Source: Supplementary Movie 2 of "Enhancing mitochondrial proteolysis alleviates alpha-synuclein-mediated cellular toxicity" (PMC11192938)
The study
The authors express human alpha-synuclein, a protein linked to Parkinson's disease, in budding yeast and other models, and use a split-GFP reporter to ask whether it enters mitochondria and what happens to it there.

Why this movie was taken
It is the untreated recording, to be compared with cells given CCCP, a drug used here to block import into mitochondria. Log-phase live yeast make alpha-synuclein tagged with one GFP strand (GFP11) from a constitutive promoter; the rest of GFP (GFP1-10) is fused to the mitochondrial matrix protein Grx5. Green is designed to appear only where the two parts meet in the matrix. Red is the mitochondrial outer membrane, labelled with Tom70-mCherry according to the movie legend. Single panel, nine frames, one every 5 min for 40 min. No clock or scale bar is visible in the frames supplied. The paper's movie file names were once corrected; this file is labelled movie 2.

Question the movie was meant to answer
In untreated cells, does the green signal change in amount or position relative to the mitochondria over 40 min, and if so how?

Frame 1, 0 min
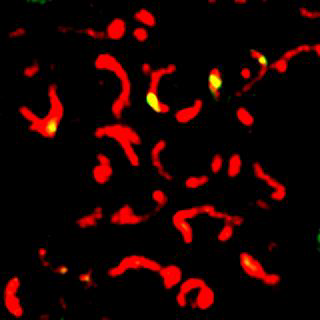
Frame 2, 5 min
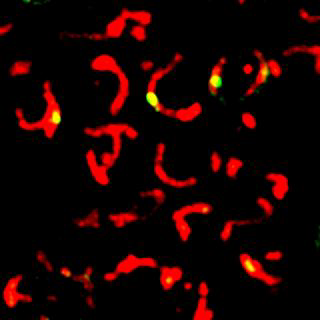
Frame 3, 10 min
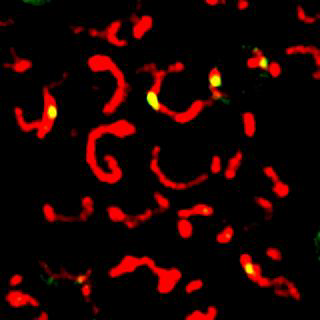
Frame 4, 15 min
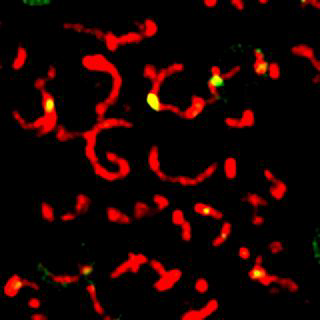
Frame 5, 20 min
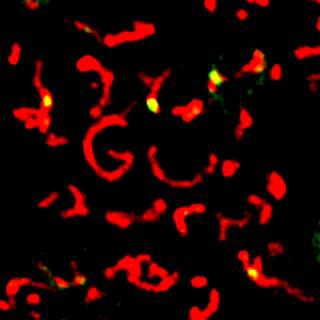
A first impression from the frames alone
A GFP cluster keeps its signal while the Tom70 beneath it thins. Seen: the focus largely overlaps Tom70 at 0 min, but by 30-40 min it is mostly GFP with little Tom70 and sits at a gap or end of the tubule. The other large foci remain strongly overlapped. The loss is sustained over several frames, so a single delay between channel exposures is a weak explanation. Inference: the options are a Tom70-poor outer-membrane domain, a matrix deposit being pinched off, local outer-membrane loss, or a cluster that was outside the matrix all along. A different focal depth for the two channels remains possible.

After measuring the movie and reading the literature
Synuclein spot persists as its mitochondrion shrinks
In one yeast cell a bright alpha-synuclein spot keeps its size while the red-labelled piece of mitochondrion holding it becomes smaller and dimmer, but red is lower at the spot than beside it in only two of nine frames, and in the last two frames red is brightest at the spot.

First, what cannot be tested: the movie has no z-stack, inner-membrane or matrix marker, or second outer-membrane marker, so it cannot show what membranes surround the spot. The claim rests on 1 of 4 tracked spots, in 1 cell, in 3 of 9 frames.

Alpha-synuclein in yeast mitochondria gathers in compact spots. In the upper-right cell one spot keeps its area (97-137 px), though its centre is saturated and its brightness cannot be judged. Red at its core drops from 250 to 124 at 30 min and then 183-185. The share of the spot clearly greener than red rises from 0.04 to 0.75, 0.63 and 0.57. No other non-edge spot in this movie exceeds 0.5 (3 of 41 spot-frames). The change is not a steady decline: partial separations at 5 and 15 min reversed, as did one at the cell's second spot.

Is red lost beneath the spot in particular? It is clearly lower there than elsewhere on the same piece in one frame, 30 min (178 against 235), and marginally at 15 min. At 35 and 40 min it is highest at the spot (226 against 142, 215 against 159), and the piece is smaller at every threshold tried. Bleed-through cannot account for this, since isolated bright green carries almost no red. A fixed-size bead on a smaller, dimmer piece fits the last two frames. It does not fit 30 min, when the piece was not yet smaller, and tubule width shows no steady fall. Depth or rotation could explain that frame; lateral lag cannot.

Faint green away from red also increases in this cell and in one other, and stays at zero in five hand-placed neighbouring regions. That these two cells have failing mitochondria is inference; no potential dye was used. The paper pictures similar cell-wide green in Fig 3c, around a spot without TMRM, and in protease deletions in Supp Fig 3c.

Fig 4a shows this same field and arrows this spot as inside mitochondria, without remarking on the red. Figures and strain table name the red label mCherry-Fis1TM, not Tom70-mCherry. No other movie gives a clean repeat: Movie 3 has too few spots, Movie 1 mixes spots with haze, and Movie 4 probably carries a matrix red label, so its 0 of 161 is not a proper control.

The nearest known result is fission biased towards matrix aggregates in yeast (PMC10703421). What remains is a single, largely ordinary example.

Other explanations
1) Depth, rotation or motion between alternating exposures and z steps: ~25%. For: 30 min dip is one frame, earlier separations reversed, the same cell's other focus did the same; methods give alternating excitation and 0.5-um z steps. Against: three consecutive frames; no lateral shift repairs it. Whether this movie is a z projection is not stated. 2) Fission isolating the deposit: ~10% as main cause. For: red piece ends near the focus at 35-40 min. Against: no inner-membrane or matrix marker, 5-min sampling. 3) Label-poor outer-membrane domain or rupture: ~3%. For: 30 min dip. Against: red brightest at the focus at 35-40 min. 4) Outside the matrix all along: ~2%. For: off-red green in this cell. Against: near-complete overlap at 0 and 10 min; for puncta in general, protease protection and Hsp78 overlap. Projection overlap alone cannot place this focus inside. Bleaching excluded: whole-frame red rises 27 to 35. Bleed-through excluded.

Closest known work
Nearest: PMC10703421 (opened in passages; same laboratory): yeast matrix aggregates with Tom70-GFP; fission biased to sites near aggregates, Dnm1/Mdv1 enriched there. Same: compact deposit on a mitochondrial fragment in yeast. Differs: FlucSM, not alpha-synuclein; passages read do not describe dimmer outer-membrane label. Left as new: only one alpha-synuclein example with a dimmer, smaller surrounding piece. PMC4889329 (opened in passages): MDCs enrich Tom70 and exclude matrix proteins, the opposite composition. PMC6851186 (opened in passages): split-GFP places alpha-synuclein at outer membrane and intermembrane space, not matrix, in HeLa, SH-SY5Y and zebrafish. Abstracts only: PMC10538663, PMC13273258.

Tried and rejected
Bleaching; bleed-through; lateral misregistration or lag to 6 px. A general effect at foci: the central and left foci never exceed 0.20. Movie 1 as a repeat: rejected, haze mixed with foci. Movie 4 as an outer-membrane control: withdrawn after seeing Supp Fig 3b and strain table. Tubule thinning as a steady trend: not supported by half-widths. Red totals in the hand-placed circles of a check include neighbours and are not used.

